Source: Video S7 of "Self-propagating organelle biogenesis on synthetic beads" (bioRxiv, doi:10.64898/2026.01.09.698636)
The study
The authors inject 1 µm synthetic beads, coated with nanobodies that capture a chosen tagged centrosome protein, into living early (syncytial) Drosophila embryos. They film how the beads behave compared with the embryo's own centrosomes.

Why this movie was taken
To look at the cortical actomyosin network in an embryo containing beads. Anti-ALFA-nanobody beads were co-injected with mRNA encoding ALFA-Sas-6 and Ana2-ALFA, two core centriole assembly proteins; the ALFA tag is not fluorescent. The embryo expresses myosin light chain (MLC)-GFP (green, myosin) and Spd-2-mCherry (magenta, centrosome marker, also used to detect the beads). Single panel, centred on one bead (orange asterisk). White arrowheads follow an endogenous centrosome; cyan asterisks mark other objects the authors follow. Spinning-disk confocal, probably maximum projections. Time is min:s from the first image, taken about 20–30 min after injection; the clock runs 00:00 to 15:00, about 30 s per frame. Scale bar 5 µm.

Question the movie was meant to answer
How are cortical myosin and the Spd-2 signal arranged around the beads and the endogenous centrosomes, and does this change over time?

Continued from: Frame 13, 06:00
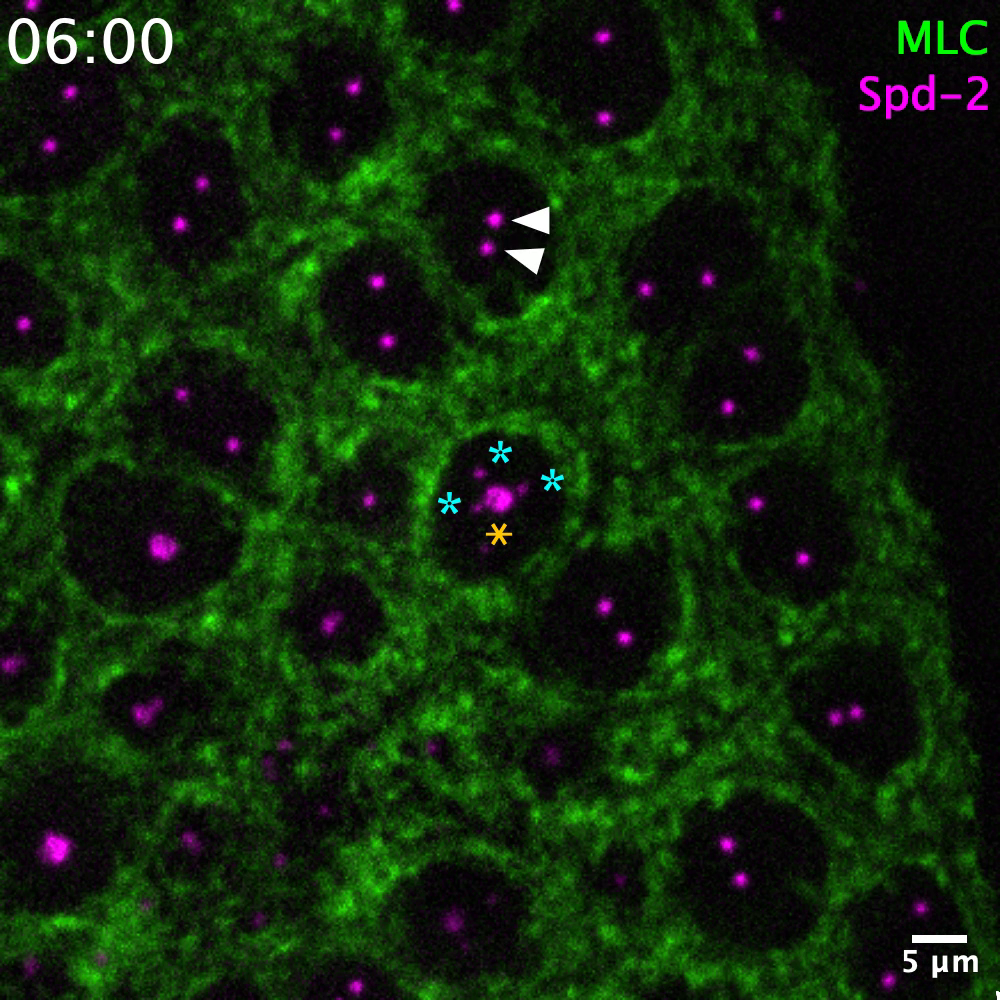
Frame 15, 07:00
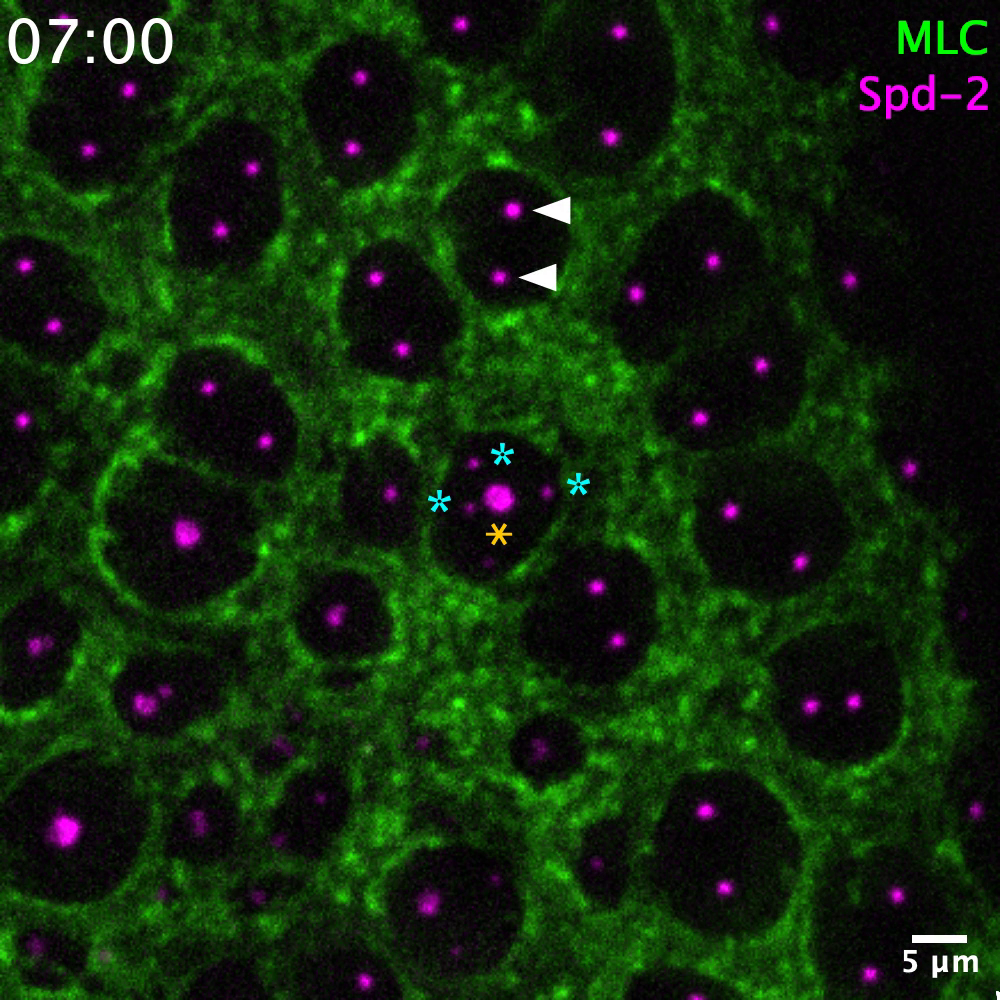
The asterisked bead has now released all three marked Spd-2 bodies. The focus toward the faint neighbour, still linked at 06:00, separates, and the three move outward from about 2–3 to 3–4.5 µm while the bead's own signal becomes round. The fainter fourth focus moves from about 4.6 to 5.8 µm. Two dimmer beads also have satellites moving away, yet the bright neighbour stays single. Compact foci that persist while spreading in several directions favour disengaged centriole-like units, probably moved by microtubules, over transient scaffold fragments, though Spd-2 alone is not proof.

Endogenous centrosomes keep separating, and some close pairs catch up: the arrowheaded pair opens from 2.7 to 6.2 µm, whereas several wider pairs gain only 0.5–1.5 µm, consistent with migration slowing as they spread around nuclei.

MLC borders sharpen around centrosome pairs and several dim beads, probably as actin caps expand. The asterisked bead's clearing stays about 12–14 µm wide, with its foci inside, although its rim thins in places.

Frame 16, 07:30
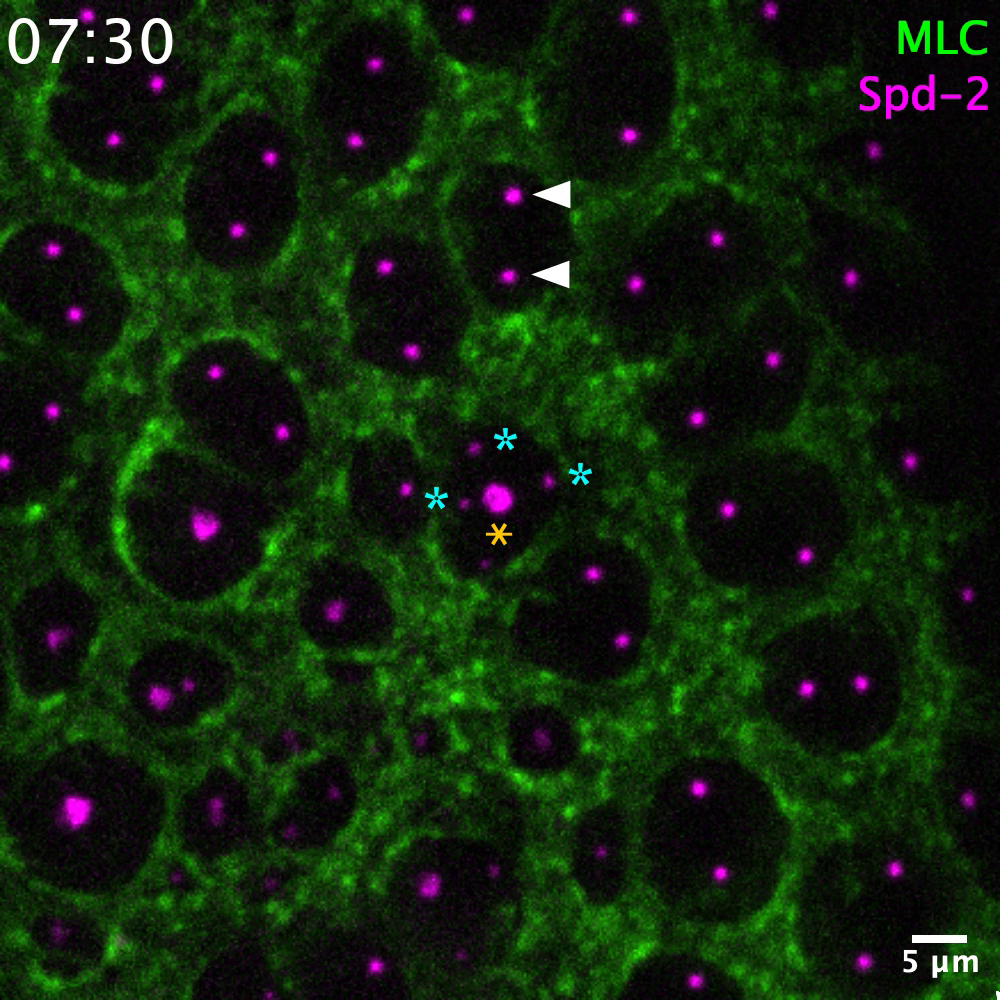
The endogenous centrosomes are still being driven apart, at a pace that has settled since the start of interphase. Most pairs lengthen by about 0.7–1.5 µm in these 30 s (mean about 1 µm, similar to the preceding 30 s but below the roughly 1.6 µm of 05:30–06:00), including the widest complete pair (about 9.6 to 10.8 µm) and the arrowheaded pair (6.2 to 7.3 µm). Continued motor-driven movement around nuclei fits best, because differently oriented pairs all lengthen.

The asterisked bead's satellites move unevenly: the fastest goes from about 4.0 to 5.1 µm, the others gain less than 0.5 µm, and the fainter fourth hardly moves. Each is therefore probably pulled or pushed independently. The faint neighbour comes about 1.3 µm closer, along with cortical flow from that side.

Cortical MLC has begun to fall over most of the field, by roughly 15% on average, while endogenous Spd-2 foci do not dim, so this is probably the start of the next cell-cycle-driven loss. The asterisked bead's rim fades with it and becomes incomplete, although the clearing persists. Against this trend, one dim bead with a satellite gains a more enclosed, oval clearing, and part of the bright neighbour's rim stays strong. The bright neighbour still releases no distinct satellite.

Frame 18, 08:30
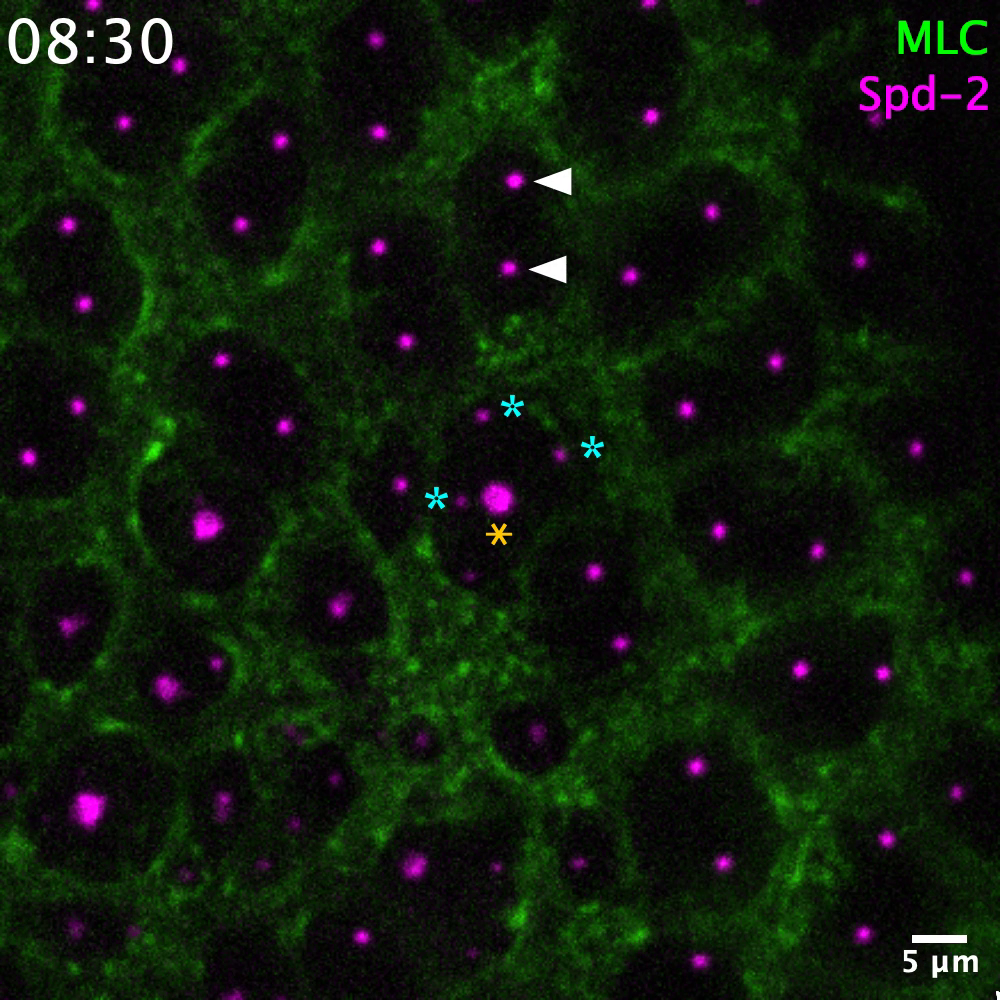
The embryo is probably heading back toward mitosis. Cortical MLC dims steadily through 08:00 and 08:30, and rims around centrosome pairs blur or break up, as expected if rising Cdk1 activity suppresses Rho-driven myosin recruitment. Spd-2 foci stay bright, arguing against a general focal shift. The loss is patchy: MLC fades strongly around the asterisked bead, while puncta persist among the dim beads and rim arcs elsewhere, without the clear advantage that the dim-bead area showed in the previous loss.

Endogenous separation slows further: most pairs gain only 0–1.2 µm in this minute (the arrowheaded pair about 7.4 to 7.9 µm), although one late pair opens from 5 to 7.6 µm. Most centrosomes are probably nearing opposite sides of their nuclei.

The asterisked bead's satellites continue outward. Two reach about 7–8 µm from roughly 5, the faint fourth goes from 6 to 7.4, but the one facing the faint neighbour stays near 3.3 µm, perhaps held by opposing microtubule forces. The clearing still encloses them and seems to lengthen, though its rim is weak. Satellites of two dimmer beads also move 1.5–2 µm further away. The bright neighbour now sheds its first body: a small bulge resolves by 08:30 into a faint Spd-2 focus just beyond its surface, well after the asterisked bead's release.

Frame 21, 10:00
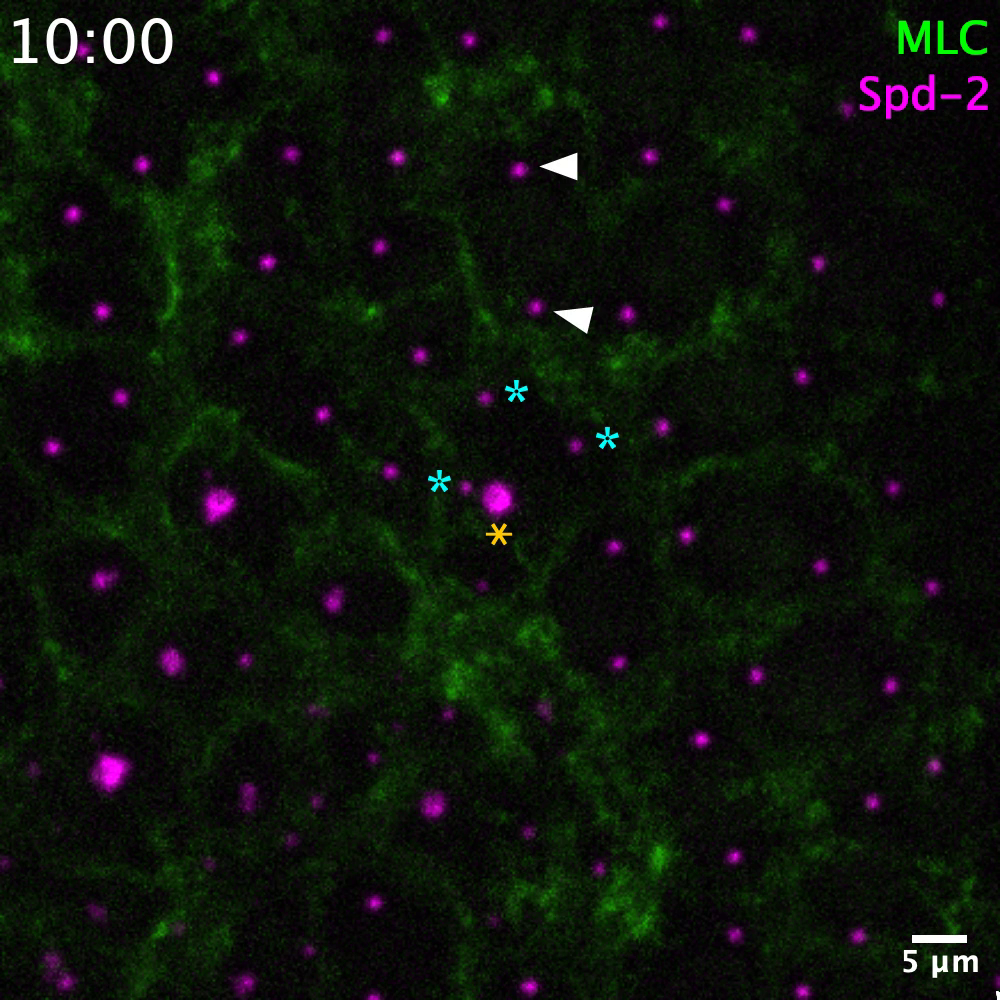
The embryo is now entering mitosis, as expected if Cdk1 activity is shutting down Rho-driven myosin recruitment: MLC dims further and its network breaks into patches and short strands. Endogenous Spd-2 foci also lose about a quarter of their peak brightness, fitting earlier work in which centrosomal Spd-2 rises through S phase and starts to fall before mitosis (PMC10898259). The asterisked bead's own Spd-2 is only just turning down after a peak near 09:30, so it seems to lag behind.

Centrosome pairs separate in all orientations, fastest after 09:00; the arrowheaded pair goes from 8.0 to 9.4 to 12.5 µm. The 08:30 slowdown was therefore a pause, not an endpoint. Pairs toward the embryo edge gain about 3.5–5 µm, but most on the opposite side only about 1.5–3 µm. A mitotic wave arriving first near the edge, where MLC also returned first last cycle, could explain this.

The asterisked bead's two far satellites reach about 9.2 and 8.4 µm but hardly move after 09:30, and the near one stays at about 3 µm. They probably do not share the spindle-associated forces separating centrosome pairs at this stage.

Bead clearings blend into the dimming cortex, although the bright neighbour keeps partial rim arcs and its faint released focus stays close beside it.

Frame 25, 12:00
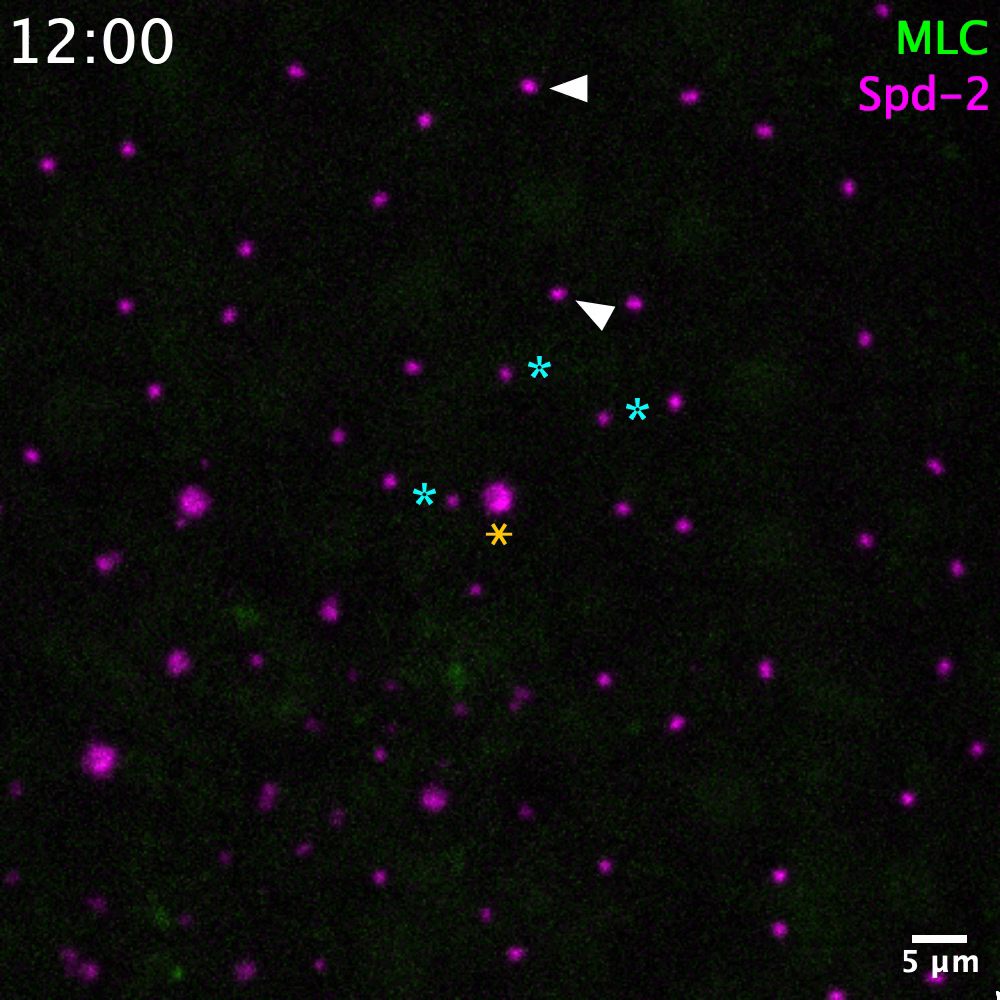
The spindles are now probably elongating in anaphase. The arrowheaded poles creep from 12.6 to about 13.8 µm by 11:00, as expected of a metaphase-like pause, then reach 15.5 and 19 µm at 11:30 and 12:00. Other pairs gain about 4–6 µm, including those that lagged at 10:00, repeating the previous mitosis about 8.5 min earlier. Spd-2 foci remain single, so centriole disengagement is not yet visible. Endogenous Spd-2 is dimmest at 11:00–11:30 and begins to recover at 12:00, while the asterisked bead's Spd-2 falls by nearly a fifth over the two minutes, so the bead's scaffold also follows the cycle.

Cortical MLC falls to near background by 11:30–12:00, lingering weakly among dim beads. Without a network, no bead clearing can be read, so the beads pattern myosin only when the cell cycle permits its recruitment.

The asterisked bead's two far satellites stall until 11:00, then move from about 9 to 11–12 µm as the spindles lengthen. Contrary to my 10:00 note, they may respond to spindle-associated forces, although cortical flow contributes. The near one stays at 3–4 µm. The nearest bright bead gains a second faint focus, emerging on the other side from the one it shed earlier; the two now lie about 2 and 3.5 µm away.

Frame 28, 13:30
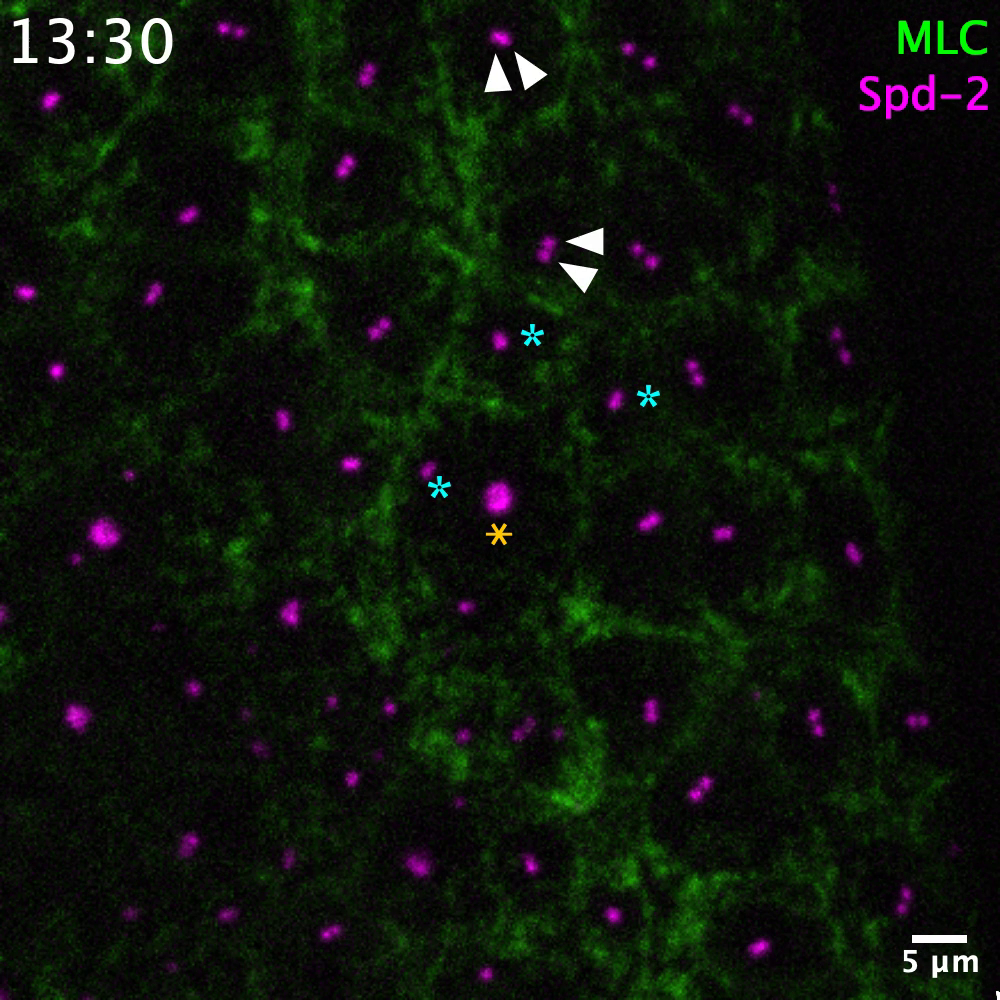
The embryo is leaving this mitosis, repeating the 03:30–04:30 sequence about 8.5 min later. The arrowheaded poles stop at about 20 µm by 12:30. MLC returns first near the embryo edge and spreads inward by 13:30, probably as falling Cdk1 activity permits Rho signalling again. Endogenous Spd-2 foci begin splitting at about 13:00; by 13:30 many, including both arrowheaded ones, are doublets 1–2 µm apart, as expected when centrioles disengage.

The asterisked bead's satellites show no clear doublets, but at least two are already elongated at 13:30, perhaps the first sign of splitting. The two far ones reach about 14 µm, mostly by 12:30, but surrounding centrosomes also move outward then, so shared cortical flow weakens my spindle-force reading at 12:00. The near satellite moves from about 5.3 to 7 µm after 13:00 while the once-faint neighbour beside it stays put, so it is probably moved independently. That neighbour has had no partner since it appeared, yet its Spd-2 has grown to the brightness of an endogenous centrosome. The bright bead's two foci also spread, to about 3.5 and 6 µm.

MLC re-forms around a roughly 15 µm clearing at the asterisked bead, with a patchy rim and the far satellites beyond it, so bead-linked patterning again returns with myosin.

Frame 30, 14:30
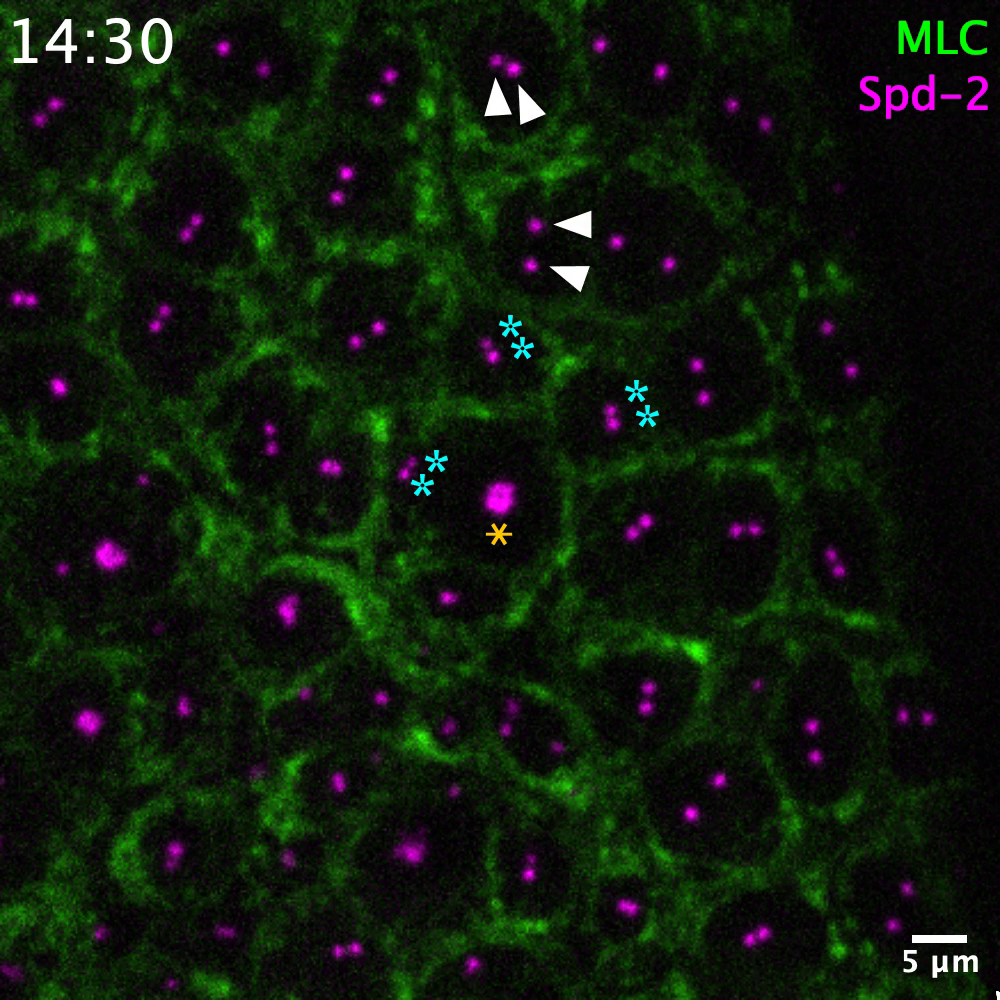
The asterisked bead's three marked satellites now behave like real centrosomes: each, elongated by 14:00, resolves at 14:30 into two Spd-2 foci about 1.2 µm apart. They were released singly after the previous mitosis and split after this one, as expected if each carried a centriole that duplicated and then disengaged. This strongly weakens the scaffold-fragment explanation, although centrioles are not labelled directly. They split later than most endogenous centrosomes: one arrowheaded doublet has already opened from about 1.1 to 3.6 µm, while the other lags at 1.8 µm. The once-faint neighbour also stretches into an elongated, probably double focus, so it too seems to be duplicating; the unmarked fourth satellite elongates without resolving.

Cortical MLC recovers strongly, probably as Rho signalling resumes, and consolidates into rims. The bead's clearing widens to about 17 µm, with its near satellite inside, now 8.7 µm away. The two far satellites occupy myosin-poor areas partly bounded by MLC, suggesting that they too can pattern cortex, although one lies close to an endogenous pair's domain.

The bead itself remains single and, unlike last cycle, shows no clear new release, whereas a moderately bright bead farther away begins to sprout projections. The bright neighbour's foci spread to about 4.5 and 7.5 µm without visibly splitting.

